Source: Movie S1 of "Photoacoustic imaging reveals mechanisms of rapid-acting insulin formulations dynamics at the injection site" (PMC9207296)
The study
The authors inject dye-labelled insulin lispro, in the Humalog or Lyumjev formulation, into the ears of live nude mice and follow it by photoacoustic microscopy.

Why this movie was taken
It shows the Humalog formulation, which lacks the citrate and treprostinil added in Lyumjev. Green is insulin lispro carrying the near-infrared dye sulfo-cy7.5 (780 nm); red is blood, imaged without label (559 nm). The dose was probably 0.10 µl at 1.2 mM. The mouse was anaesthetised, woken after 180 min and imaged again at 6 h, so position may differ. Single panel with a clock, 3 to 360 min; planned images at 3, 10, 15, 20, 25, 30, 45, 60, 90, 120, 150, 180 and 360 min, each taking about 220 s. Scanned field about 2.75 by 4 mm; no scale bar visible. Whether the display is rotated or rescaled is not stated.

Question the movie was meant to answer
How do the distribution and amount of labelled insulin at the injection site change over time, relative to the blood vessels?

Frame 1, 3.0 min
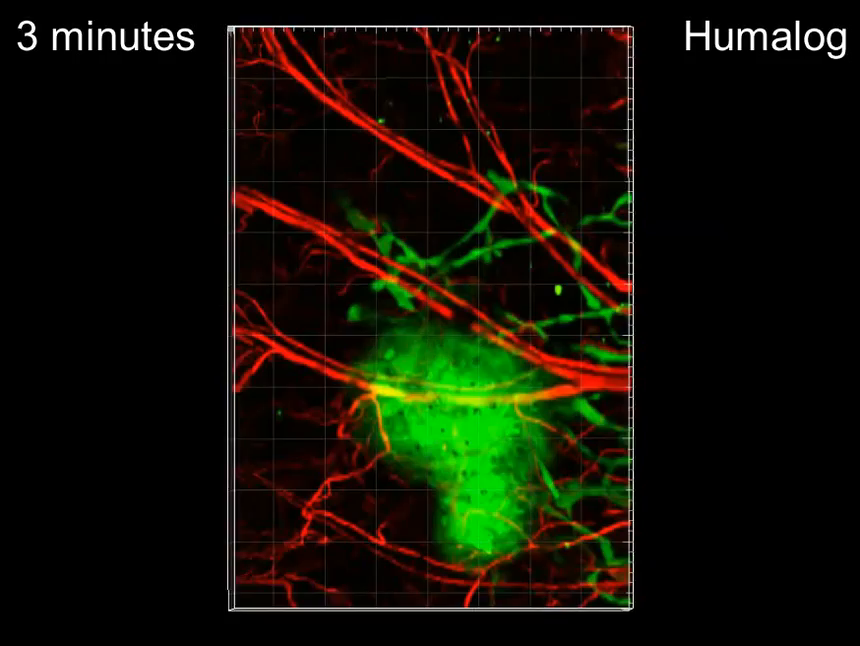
The mouse ear is thin skin fed by arteriole-venule pairs that branch into fine vessels, and here it holds a fresh depot of insulin lispro. In Humalog, zinc and phenolic preservative hold lispro largely as hexamers. As these additives diffuse away and the depot dilutes, the hexamers fall apart into dimers and monomers, within seconds to an hour depending on the phenolics [PMC5643355], small enough to cross capillary walls readily. Absorption therefore depends on dissociation, spread through the matrix, and local vessel surface and flow. Without Lyumjev's citrate and treprostinil, this movie tests how the tissue handles lispro unaided.

At 3 min most labelled lispro sits in one soft-edged interstitial pool, around and across a large vessel pair and densest in its narrow lower lobe. The overlap with those vessels does not show lispro inside them, since depot and vessels may lie at different depths. The small dark spots in the pool are probably structures that exclude the fluid, such as hair follicles or glands.

Lispro has also entered branching, irregularly wide, partly blunt-ended channels that carry no haemoglobin signal. These are probably initial lymphatics filled by injection pressure; an antibody carrying the same dye shows lymphatics in mouse ear [PMC9534965]. Haemoglobin outlines most of the vessel network, but one vessel bordering the upper lobe loses it over a short stretch beside the dense dye. Injected fluid may be compressing it, though depth or focus could also explain the gap.

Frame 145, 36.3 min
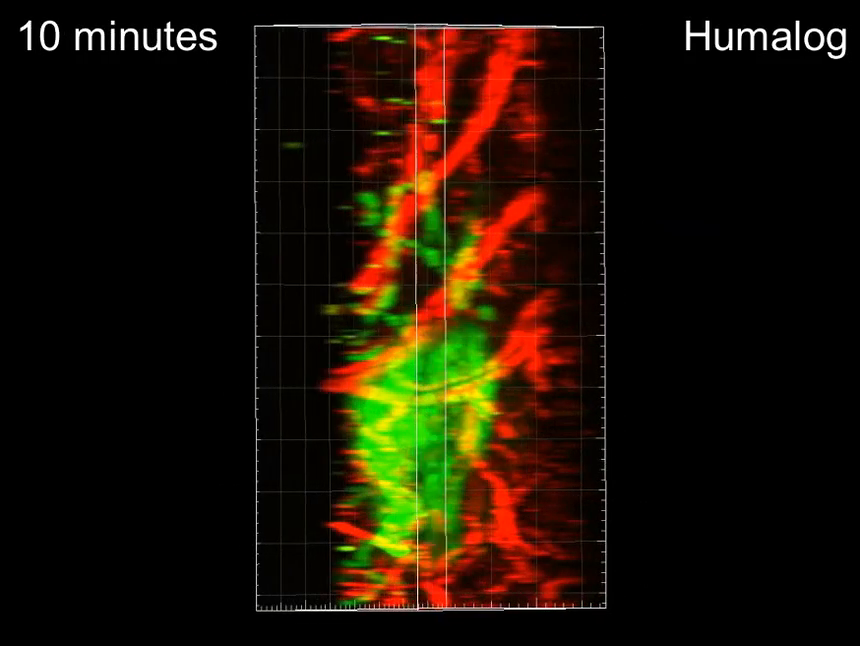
Between 3 and 10 min on the clock, most labelled lispro stays in the depot, and the channels leading from it still carry dye. Turning the reconstruction past edge-on and toward its other face accounts for the apparent narrowing and the reversed vessel slope, so the depot has not shrunk, and modest absorption cannot be judged from this angle.

The side view adds depth: from 3 min lispro already lies on both faces of the vessel layer, as a thick bulge on one and a thinner sheet on the other. The mouse ear has skin on both sides of a central cartilage sheet pierced by holes for vessels and nerves [PMC11883244], so the injected fluid has probably pushed apart the matrix on one side and also reached the cartilage or the skin beyond it. By 10 min the thin sheet is somewhat brighter while the bulge keeps its thickness, as spread across the ear would produce. Lispro near the vessels has only a short path to capillary walls, whereas molecules in the outer bulge must diffuse farther, and hexamers in the concentrated core probably dissociate more slowly. The dye-filled channels run at about vessel depth, which fits dermal lymphatics, although depth blur means overlap cannot prove entry into blood. Haemoglobin persists in the large vessels.

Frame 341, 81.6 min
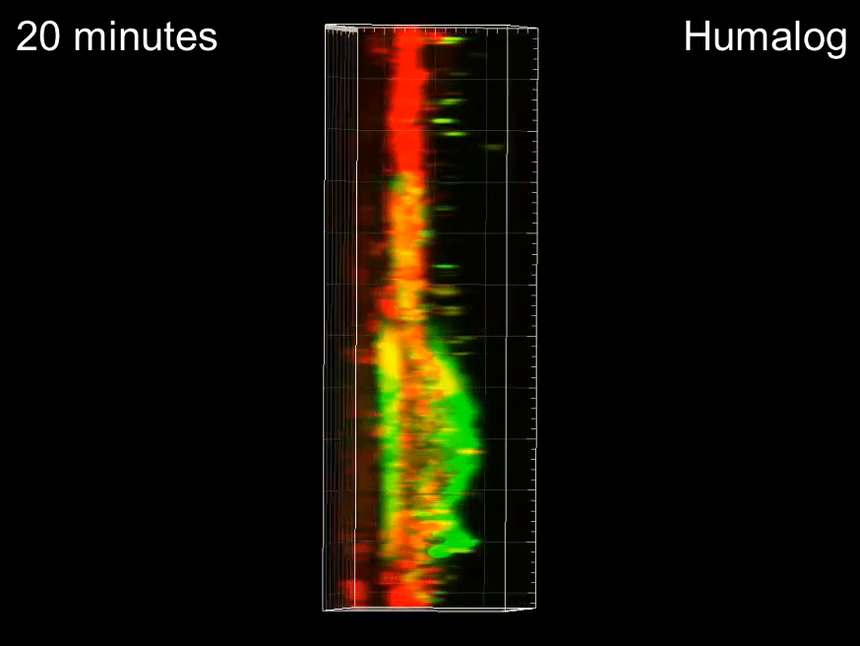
Between 10 and 20 min on the clock, lispro is redistributing within the ear while the neighbouring vessel refills. Compared face-on with 3 min, the upper lobe is clearly brighter by 10 min and brighter again at 15 min, while the dense lower lobe dims slightly and becomes a few per cent broader; the dark fluid-excluding spots stay distinct. This fits flow and diffusion away from the densest region, which would dilute lispro and additives and so favour hexamer dissociation. A dye's absorption can also change with its surroundings, as shown for an antibody carrying this dye [PMC10704085], so brightness is not a direct measure of amount.

The haemoglobin-free gap in the vessel bordering the upper lobe is about a third shorter at 10 min than at 3 min and shorter still at 15 min. The vessel probably reopens as local fluid pressure falls, although a shift in depth could contribute.

Edge-on at 15 and 20 min, the sheet on the far face keeps brightening beside a bulge that stays thick, so lispro is still moving across the ear, with part of it close to capillaries and the bulge perhaps a slower reserve. The channels keep their branching pattern but are already nearly a fifth dimmer at 15 min than at 3 min, so probable lymph drainage has begun. The large vessels show no obvious widening.

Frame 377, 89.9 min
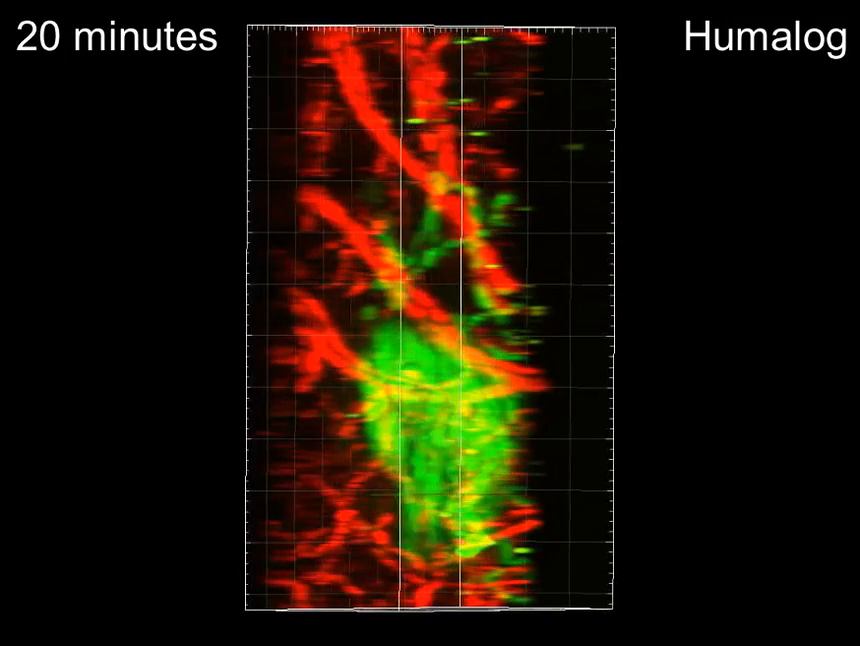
The clock stays at 20 min while the reconstruction turns from edge-on to oblique, so the depot's apparent broadening is a change of view, not spread of lispro, and this interval gives no new clearance rate.

The turn does help sort out the routes available. Beyond the depot, the lispro that overlapped blood edge-on separates into slender, branching tracks, some running through gaps between the large vessels and others crossing or lying alongside them. Much of that overlap was therefore projection, and long stretches of the large vessels carry no detectable lispro. This supports initial lymphatics, or fluid tracking along tissue planes, over lispro filling the blood vessels. It does not rule out absorption, because flowing blood would probably dilute and remove lispro too quickly for it to build up visibly.

The tracks are fainter than the depot, so most lispro still waits in the interstitium. Haemoglobin-filled vessels continue across it, so exchange surface remains close by.

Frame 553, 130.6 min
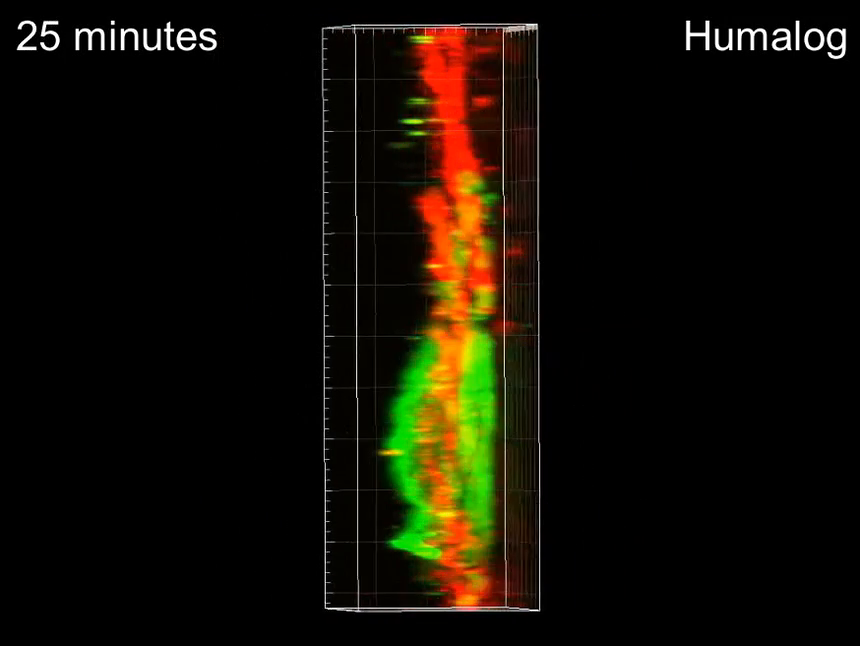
Between 20 and 25 min on the clock, the ear keeps a large interstitial lispro reserve while blood signal recovers around and within it. Face-on, the upper lobe goes on brightening slightly and the lower lobe dims, but its width changes by only a few per cent, so dye is evening out within the depot more than advancing beyond it. The gap in the vessel bordering the upper lobe shrinks to less than a third of its 3 min length. More haemoglobin-filled branches also stand out across the lower lobe. Together these suggest that vessels squeezed by the injection are refilling, although weaker masking by dye or a change of depth could contribute.

Close to edge-on, lispro flanks the vessel layer with a bulge on one side and a substantial flatter sheet on the other, so exchange vessels probably receive lispro from both faces. A bright patch at the lobe's tip projects outward on the bulge side, possibly marking the needle track.

The channels keep their branching pattern, with no advance, but have lost about a quarter of their 3 min dye signal, as slow lymph drainage would produce. Their offset toward the flatter sheet here can come from the view not being fully edge-on. Blood absorption remains unseen.

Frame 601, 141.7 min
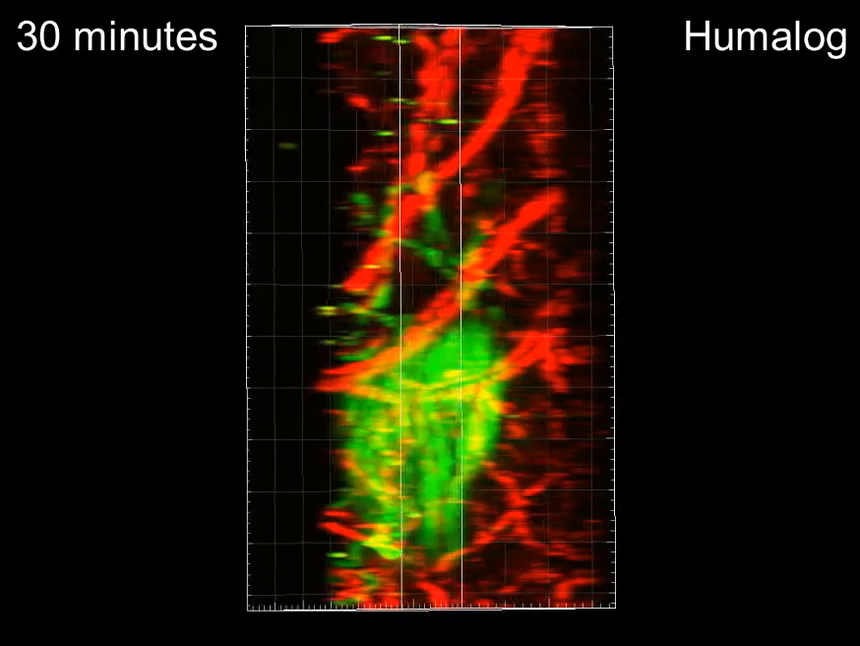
Between 25 and 30 min on the clock, the ear still holds lispro on both faces of its vessel layer, with no resolvable change in how it is shared between them. In matching edge-on views at the two times, the bulge keeps its thickness and dims only slightly, while the opposite sheet is unchanged. The bright patch at the bulge's tip persists.

Fully edge-on at 30 min, the channels lie within the vessel layer, as expected of dermal lymphatics running beside the blood vessels. As the reconstruction opens obliquely, they reappear as faint branches bridging the gap between large vessels and hold far less dye than the depot.

Haemoglobin-filled branches converge on and cross the depot, so blood exchange surface is nearby. Hexamer dissociation and diffusion through the matrix could therefore limit uptake more than lack of vessels, although flow itself is not measured and the brightest dye is close to the display's ceiling, which could hide modest loss.

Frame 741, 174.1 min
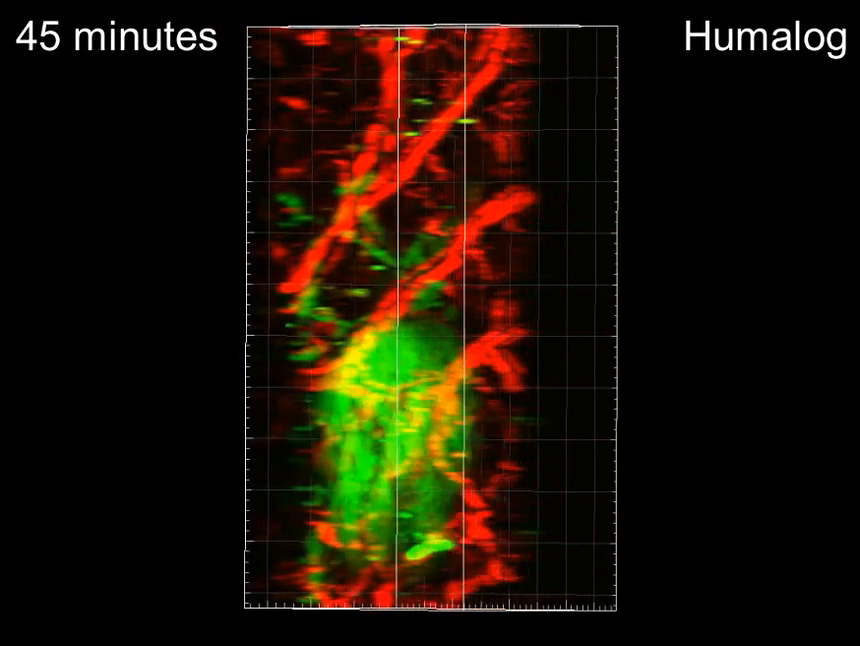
Between 30 and 45 min on the clock, the lower lobe begins to lose lispro while the upper lobe holds its signal. Close to face-on, the depot keeps nearly the same outline, but the lower lobe dims by roughly a tenth, and two small places become distinctly poorer in lispro: one below the large vessel pair that crosses the depot, where a loop of fine vessels was filled at 30 min, and one on that pair. Loss through capillaries, diffusion and drainage could all contribute.

At 30 min the vessel bordering the upper lobe is filled along its whole length, so the haemoglobin gap seen since 3 min has closed. Temporary compression by injected fluid that has since spread or been absorbed would explain this. Fine branches within the lower lobe are prominent at 30 min and weaker at 45 min, which could reflect filling or focus. The large vessels show no clear widening.

The channels keep the same branching pattern but carry about a fifth less dye at 45 than at 30 min, and over 40% less than at 3 min. If they are initial lymphatics, they are draining faster than the depot refills them, even under anaesthesia. Small dark spots stay distinct, so lispro has not filled those structures. The bright tip patch shifts relative to the lobe as the view turns, confirming a different depth and still fitting a needle track.

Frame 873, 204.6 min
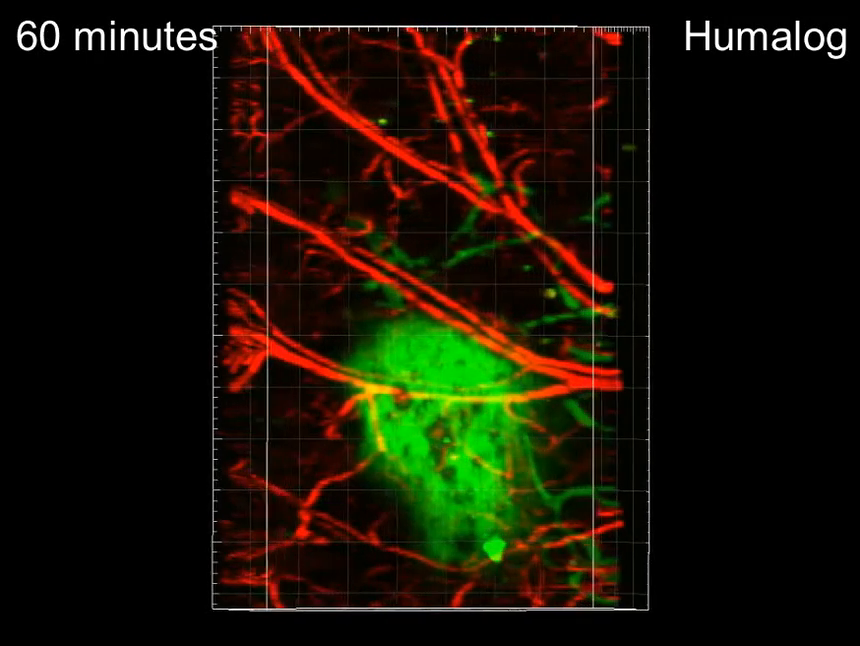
Between 45 and 60 min on the clock, the ear loses lispro mainly from the bulge, so clearance is uneven through its depth. Edge-on, the bulge is about a quarter dimmer at 45 min than at 30 min and dimmer again at 60 min, leaving a rim outside the vessels, while the sheet on the far face stays as bright as before. That argues against the bulge being the slow reserve I supposed. Haemoglobin signal lies inside the bulge, from fine vessels and from large vessels arched toward that side, so capillary uptake is plausible, with diffusion and draining of injected fluid as other routes.

The tip patch now stands farther out from the vessel layer than at 30 min. Local swelling around the needle entry could do this, or dye extruding along the track.

Close to face-on, the lower lobe is patchy, and two lispro-poor gaps are distinct, each carrying haemoglobin signal. They may be follicles with their capillaries, or holes in the ear's cartilage that carry vessels [PMC11883244]; the latter would fit if the persistent sheet is dye held in or on cartilage, which is a guess.

The channels keep their pattern but continue to fade, consistent with lymph drainage. Scattered specks lie mostly on the bulge side, unconnected to the channels, and may be hair or pigment. The large vessels show no clear widening.

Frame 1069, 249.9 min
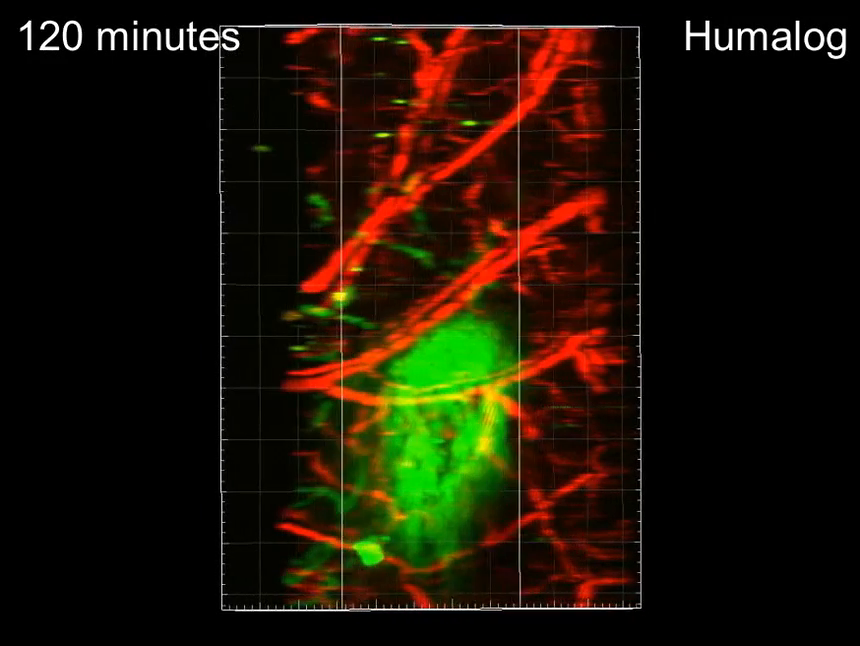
Between 60 and 120 min on the clock, the ear keeps losing lispro from the bulge while the sheet across the vessel layer persists. Face-on at 90 min the depot's outline is close to that at 60 min, with the lower lobe's soft margin slightly broader. Edge-on at 90 and 120 min, however, the bulge is a faint, narrow rim, less than half as bright as at 30 min, beside a sheet still near the display's ceiling. Vessels reaching into the bulge may help clear it, and diffusion or draining of injected fluid could contribute. The sheet may exchange poorly with blood, or be supplied from the bulge as fast as it loses dye; a saturated sheet could also be losing lispro unseen.

The bright tip patch stays compact and stands outside the thinning bulge. It is therefore probably dye trapped in the needle track or leaked onto the skin, exchanging little with the tissue pool.

The probable lymphatics keep their pattern at 90 min but hold only a little over a third of their 3 min signal, down from about half at 60 min, so they are emptying. At 120 min they look broken in oblique view, which the angle may exaggerate. The large vessels show no clear widening, so this loss proceeds without visible vasodilation.

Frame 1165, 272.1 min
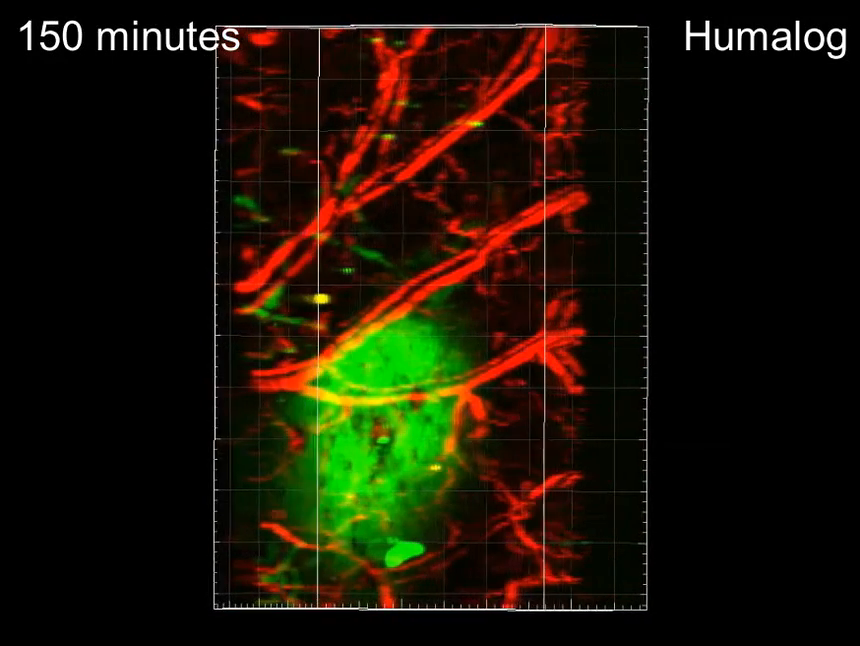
By 150 min on the clock the ear still holds a large lispro pool, but the probable lymphatics have largely drained. Face-on at 120 min they are already incomplete: one arm of the branching pattern has almost gone and the rest survives as separate segments, so their broken look was not just the oblique angle. By 150 min the branches flanking the lower lobe lose about half of their remaining dye, while neighbouring fine haemoglobin-filled vessels fade only slightly. Local drainage or weaker refilling therefore explains this better than a shift in position or focus.

The depot keeps almost the same footprint between 120 and 150 min, with a hazy margin as diffusion into the surrounding matrix would produce. The upper lobe is close to the display's ceiling, so steady brightness there does not exclude continuing absorption.

In the lower lobe, one lispro-poor gap contains haemoglobin signal and a small central dye spot at both times, perhaps a hair follicle with its capillaries, a vessel-carrying hole in the ear cartilage, or a small bleed. The large vessels do not clearly widen.

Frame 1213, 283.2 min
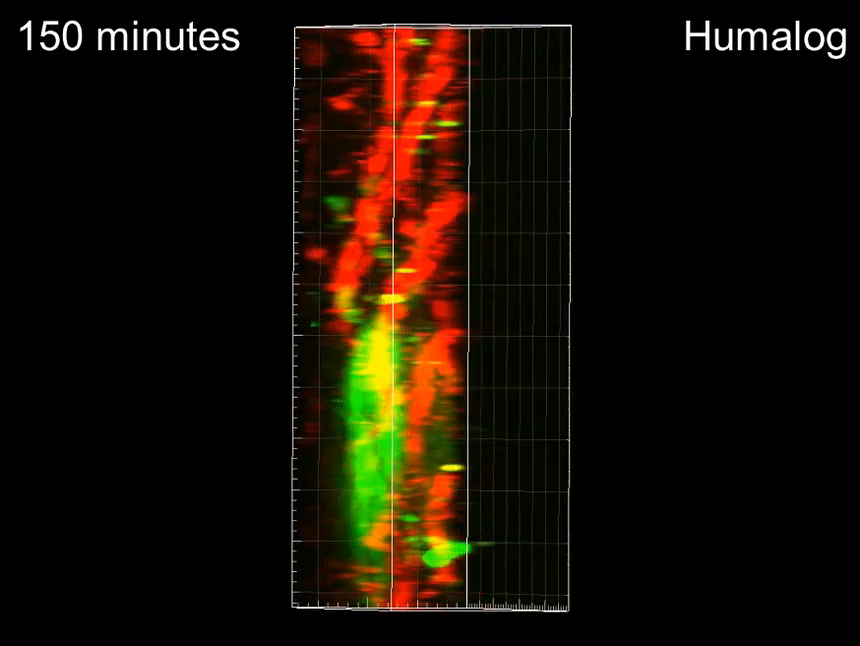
The clock stays at 150 min while the reconstruction turns from face-on toward edge-on, so the depot's narrowing is a change of view and gives no new clearance rate. The turn does show where the ear still holds its lispro: most forms one dense layer on the face of the skin away from the bright tip patch, and only a faint haze remains on the patch's side, where the bulge was. Because the view is not fully edge-on, part of this separation is lateral, but it fits the uneven depth loss suggested at 90 min.

The large vessel pair beside the upper lobe sweeps across the depot, so the growing overlap comes from projection and depth blur, not lispro entering blood. The tip patch swings clear of the dense layer and tapers outward, supporting trapped or leaked dye. Several scattered specks absorb at both wavelengths, favouring pigment or hair over travelling lispro. The probable lymphatics remain faint fragments among the vessels.

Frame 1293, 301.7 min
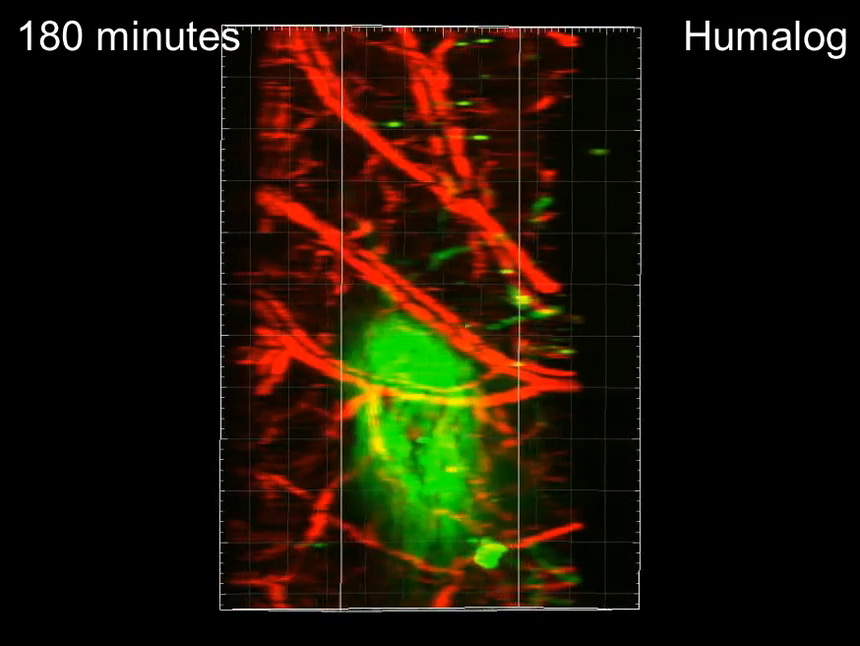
Between 150 and 180 min on the clock, the lispro left in the ear changes little. In matching edge-on views, the dense sheet on the face away from the tip patch looks the same at both times, and the bulge side keeps only a faint haze. The sheet is near the display's ceiling, so slow absorption could continue unseen, but rapid loss from it is unlikely.

The large vessel pair crossing the depot arches toward the former bulge in side view, so part of the haemoglobin signal there comes from these displaced or curving vessels and not only from fine branches.

In the oblique view, the lower lobe stays patchy around a lispro-poor gap while the upper lobe remains denser. The probable lymphatics appear only as short fragments between large vessels, in keeping with their earlier fading. The tip patch stays compact, and the large vessels show no clear widening.

